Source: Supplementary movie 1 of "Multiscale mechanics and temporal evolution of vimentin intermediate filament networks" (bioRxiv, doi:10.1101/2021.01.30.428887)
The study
The authors separate what single-filament mechanics, filament length and filament–filament interactions each contribute to the mechanics of vimentin intermediate filament networks. There are no cells here: filaments are assembled in vitro from recombinant human vimentin.

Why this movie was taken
It shows one filament-pair experiment. Each filament is attached between two 4.5 µm polystyrene beads held in optical traps in a microfluidic flow cell. The two filaments are placed perpendicular and in contact, and one is moved across the other in the same plane at 0.55 µm/s while the force on one bead is recorded. Confocal imaging; vimentin is labelled with Atto647N (about 4%), presumably the red signal. The meaning of green is not stated. Single panel; buffer for this pair, frame interval and scale are not given.

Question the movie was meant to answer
Do the two filaments interact when one is moved across the other, and what happens to their shapes?

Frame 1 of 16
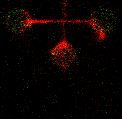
Two vimentin filaments, assembled from purified human protein, are held crossed so that any contact between them can be tested by pulling. From other work, vimentin dimers are α-helical coiled coils that pair into tetramers, bundle laterally and join end to end into a roughly 10 nm filament. Such a filament bends easily yet stretches far, because its helices can unfold under load. In a cell's network, stiffness also depends on whether filaments hold on to each other where they meet. Charged surfaces should repel, while ions bridging them or hydrophobic patches could bind them. Moving one filament across the other asks whether they slide freely or catch, in which case both should bend at the contact.

For now neither filament shows a clear kink. One spans two beads as a straight, taut line. The other runs from a third bead across its middle, presumably to a fourth outside the field. This second filament looks fainter and ragged, perhaps from thermal motion or sparse label during the scan. The first carries more vimentin signal toward one bead, possibly a bundled stretch, and vimentin also coats parts of the beads. The crossing shows overlap, but cannot yet reveal binding.

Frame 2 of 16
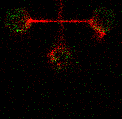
The second filament is being brought into position rather than dragged: it blurs together with its bead, so the pair has probably moved in depth, which is how one filament can be pressed onto the other. In a related assay, vimentin is lowered onto a microtubule in this way before being moved across it (PMC8213705). The visible bead and the crossing also shift by about 0.5 µm toward the bead where the first filament carries most vimentin, while the first filament's beads stay in place. The change in depth explains the more diffuse filament and bead coat better than a loss of vimentin would.

The first filament stays straight. Because this small shift runs along its axis, even a bound contact would mainly tighten one side of it and kink the moving filament. Any such kink is within the second filament's raggedness, so the frame does not yet show whether the two are bound, or even touching.

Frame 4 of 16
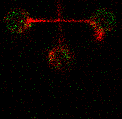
The second filament is still being held out of focus with its bead, and no load yet shows at the crossing, so these frames cannot tell a bound contact from filaments that merely touch or miss each other in depth. The crossing and bead move by no more than about 0.3 µm, and the filament's path shows no V. A shift this small in such a faint, blurred filament could be thermal motion or scan noise. The pair is probably being set in depth before the drag.

The first filament spans its beads without a kink, so nothing is pulling it sideways. It looks dimmer and more broken up only in the last of these scans, having kept its brightness until then. Photon noise or a slight focus change therefore fits better than steady bleaching or lost protein. Its vimentin-rich tail beyond the other bead wavers by no more than about 0.3 µm and does not deflect the span, as expected of a loose end or bundle that carries no load.

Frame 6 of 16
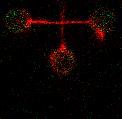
The filaments now seem to catch where they cross: as the second filament is drawn lengthwise across the first, it begins to carry the first with it. First the second filament and its bead return to focus and shift about 0.4 µm back along the first filament. The bead then retreats from the crossing by about 0.8 µm, and the straight first filament becomes a shallow V about 0.2 µm deep, with its lowest point near the contact, while its own beads barely move. Frictionless sliding should leave it straight, so the contact is probably transmitting force, through bound sites or strong friction. The bend is still small, so fluid drag or fluctuation of a slack filament cannot be excluded. The bead moves much farther than the contact, so some sliding, stretching or taking up of slack must also occur.

During the sideways shift the second filament's two halves are briefly out of line at the crossing. That could be a catch, but the filament moving partway through the scan explains it equally well. Its sharper outline comes with the refocusing, so this alone does not show rising tension.

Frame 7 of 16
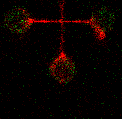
The second filament now seems to slide lengthwise through the contact without carrying the first filament along. Its bead retreats by about 1.3 µm, yet the first filament has lost its shallow V and spans its beads straight again. A bound contact that kept bearing load should have deepened the V as the bead withdrew. My earlier reading of a catch is therefore weakened: the bend was either a brief, weak attachment that let go or a fluctuation of the first filament.

The moving filament's segment between crossing and bead has lengthened by about half. Sliding explains this if the unseen bead follows at the same pace; if it lags, stretching through helix unfolding could contribute, as vimentin is known to do under load. The straight first filament suggests that any friction at the contact is now too small to bend it visibly, so electrostatic repulsion may be outweighing attraction, though weak, short-lived bonds remain possible.

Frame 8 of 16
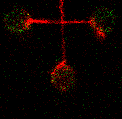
The second filament keeps sliding lengthwise through the crossing, and any grip the first filament has on it remains weak. Its bead retreats steadily by about another 1.3 µm, and the segment between crossing and bead lengthens by nearly the same amount, about a quarter. The first filament moves toward the retreating bead by only a hint near the contact, a dip no larger than its earlier fluctuations. If the contact were firm, it would have been carried much farther or the second filament would have had to stretch strongly.

The second filament now shows more than twice as much vimentin signal per length beyond the crossing as on the bead side. That could mean local stretching and thinning below a frictional contact, or a better labelled or thicker stretch being drawn in, though focus could also produce it. The vimentin cap on its bead has tilted, probably because the bead rotated in its trap, which may also feed out some length.

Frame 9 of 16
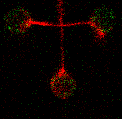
The two filaments now appear to be gripping each other, because the second filament drags the first along as its bead withdraws. The first filament bends into a shallow V, lowest at the crossing, while its own beads barely move. Its contact point shifts about 0.5 µm, over a third of the second bead's roughly 1.3 µm retreat. The V is deeper than earlier fluctuations, so my reading of steady, weakly resisted sliding needs revising: the hint of a dip in the last note may have been this catch beginning.

The segment between crossing and bead still lengthens by about a tenth, through some mix of slip, stretch and bead rotation. Its vimentin cap now faces the crossing, as tension turning the bead would produce. Beyond the contact the second filament looks more diffuse, perhaps slack and fluctuating, as expected if the contact bears load. Ionic bridges or hydrophobic patches could supply the grip, but friction remains possible. The first filament need lengthen only about 0.5%, too little to require helix unfolding.

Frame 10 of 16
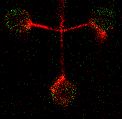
The contact now holds: the second filament pulls the first into a clear V with its tip at the crossing. The contact moves about 0.9 µm, roughly 70% of the second bead's advance, compared with just over a third last time, so slip has largely given way to a grip. The segment between crossing and bead lengthens by only about 4%. A bend that persists and deepens this way rules out a mere fluctuation. It favours bonds, probably ionic or hydrophobic, over weak sliding friction, although strong friction could still look similar.

Beyond the crossing the second filament wavers, as a slack filament would if the contact carried most of the load. If so, force balance at this shallow angle puts about twice as much tension in each arm of the first filament as in the pulling segment. The first filament lengthens by only about 2–3% relative to straight, allowing for some bead rotation. Other work places this within vimentin's stiffer, elastic range, before the force plateau of helix unfolding that begins near 15% strain (PMC10273143).

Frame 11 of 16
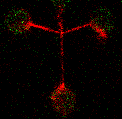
The contact still carries load, but the second filament is stretching below it or again feeding through it. Its bead withdraws about 1.3 µm, while the crossing follows only about 0.4 µm, deepening the V, and the segment between them lengthens by roughly an eighth. Over the whole rise of the V this segment has grown by nearly a third, yet its summed vimentin signal has risen by less than a fifth. Material just beyond the crossing carries over twice the signal per length, so slipping it through should have brightened the segment more. That favours stretch with some slip, though the signal is noisy and sensitive to focus. My statement that the contact now holds may therefore be nearly right for the contact itself.

Each arm of the first filament should still bear nearly twice the pulling segment's tension, yet lengthens by only about 1–2% more. Stretch would thus require the pulling segment to be much softer or thinner; it does carry only a third to a half as much vimentin signal per length.

The second filament's far bead has entered view, confirming that the whole filament is being translated. Its span above the crossing still wavers, consistent with low tension there. The cap on the withdrawing bead is drawn toward the filament, probably by load, and may release some length.

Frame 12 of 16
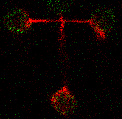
The contact has let go, and the stretched first filament has sprung back straight between its beads. The crossing recoils about 2 µm, wiping out a V built up over several frames, while the withdrawing bead moves only about 0.5 µm further. This sudden release fits rupture of one or more loaded bonds better than steady sliding friction, although a stick-slip contact could look similar. The first filament shows no sag, so most of its lengthening was probably elastic, without much lasting helix unfolding.

Below the crossing, the second filament has changed from a narrow, taut line to a faint, spread-out one, as slack makes it fluctuate during the scan. That segment spans about 2.5 µm more, roughly what the span above has lost. Its summed vimentin signal rises by about half, and the brighter material that had waited beyond the contact now lies below it. The filament therefore slipped through and brought its slack with it. A break or detachment near the bead, where its path is barely traceable, cannot be excluded from this scan. The bead's vimentin cap has also become blunter, as expected once tension falls.

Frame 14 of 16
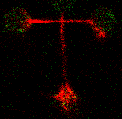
The second filament has survived the release intact, so what gave way was its contact with the first filament. It again forms a continuous, narrower line from the crossing to its bead, ruling out the break or detachment I allowed for last time. The first filament stays straight, showing that the contact bears little load and that the earlier stretch left no visible sag.

The second filament's beads no longer withdraw; the nearer one even seems to shift about 0.5 µm toward the crossing, though a changed focal plane could contribute. Pulling has therefore probably stopped, and this interval cannot test whether bonds have re-formed under load. Because the filament sharpened without its bead pulling away, its earlier spread was probably recoil or transient slack. The length that slipped through stays below the crossing: the brighter stretch still lies just beneath it and the dimmer one next to the bead, so the contrast belongs to the filament and not only to tension. By the end, the vimentin coat fills the bead's face while the bead's outline shrinks, which suggests that the pair is starting to move in depth.

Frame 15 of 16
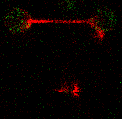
The two filaments have probably been separated, with the second carried out of the focal plane while the first stays in place. The second filament is no longer traceable on either side of the crossing. At the same time its near bead loses most of its vimentin signal, leaving two patches, and much of its other signal too, as when the focal plane only grazes a bead. Both beads of the pair have also shifted about 1 µm the same way along the first filament, as a steered pair would. A break alone would remove the line but should leave the bead's coat bright, so movement in depth explains more. Rupture or detachment of the filament remains possible, though, because a defocused filament and a lost one look alike here.

The first filament remains straight and in focus between its beads, so if the second was lifted or lowered away, no contact strong enough to drag the first visibly along remained. That fits bonds that grip under load but do not join the filaments permanently.

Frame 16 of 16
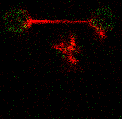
The two filaments now appear mechanically uncoupled: the second pair of beads travels back the way it came, and the first filament does not follow. The near bead returns about 7 µm toward the first filament while the far bead leaves the field, so both are probably being reset together, still out of focus. A surviving contact should have bent the first filament the opposite way, unless the second filament was slack or broken. The first filament instead stays straight, with its vimentin-rich end unchanged. No line joins the near bead to it, so the second filament's fate remains unknown. The bead's vimentin shows as several tufts, probably its coat seen at another depth or orientation.

Overall, these filaments gripped, bent the first into a V, slipped and let go, leaving it without visible sag. Reversible bonds explain this best, though the images alone cannot exclude strong friction. In a network, such contacts could probably carry load briefly, then give way before the filaments break.

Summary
Vimentin filaments are ropes of coiled-coil subunits that bend easily and stretch far, and this experiment tests whether two of them hold on where they cross. Only frame numbers are available. The second bead withdrew evenly, about 1.3 µm per frame in frames 6–11, so at the stated 0.55 µm/s these frames are roughly 2.4 s apart. In frames 1–4 the contact carried no visible load; the second pair went out of focus in frames 2–4, probably while being set in depth, and came back in frame 5. From about frame 6 the second filament was drawn lengthwise across the first, and through frames 7–8 it mostly slid, leaving the first nearly straight. In frames 9–11 the contact gripped. The first filament was pulled into a V almost 2 µm deep, lengthening by an estimated 4%, while the loaded part of the second filament grew longer by stretch and some slip. By frame 12 the contact had let go: the first filament was straight again, and the second was slack below the crossing. The second filament was still continuous in frame 14, so the contact had failed before either filament. In frames 15–16 the second filament could no longer be traced and the first stayed straight.

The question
The movie clearly shows that the filaments interact mechanically, but only partly shows how. Frames 9–11 are the main evidence: the first filament bends toward the withdrawing bead with its tip at the crossing, while its own beads barely move. The return to straight in frame 12 shows that the load passed through a contact that could release. The second filament stays narrow on the loaded side, and its shape there becomes diffuse after release. The bend in frame 6 is too small to count alone. In the paper's other movie, part of the second filament lies along the first and the pair forms a branched shape, described there as zipping; here the contact stays a single point. Without the force trace, known buffer or repeat passes, the images cannot separate ionic or hydrophobic bonds from strong friction, and they give no bond strength.

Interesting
A more strongly labelled stretch of the second filament lay beyond the crossing from frame 8 and passed below it only on release, in frame 12. Meanwhile the loaded segment grew by nearly a third with little gain in vimentin signal. A thicker or bundled stretch may bind more strongly or be too bulky to slide, leaving the thinner part to stretch. My confidence is low, since focus and fluctuation change brightness, and that part would have to be much softer than the first filament. Repeated passes over mapped segments, with force recorded, would test this.

The first filament recovered its straight shape without visible sag. The stretch was probably elastic, with little lasting helix unfolding; single vimentin filaments keep their length after repeated stretching but soften (PMC10273143). I am moderately confident, because bead tension could hide slight lengthening. Force–extension curves before and after a catch would show it.

The contact slid, gripped and released within one pass, the grip lasting perhaps 5–9 s. Several bonds may share load and fail together, or contact time may strengthen binding. My confidence is low from one event. Varying waiting time, speed and magnesium or detergent, and measuring rupture forces, would separate these.

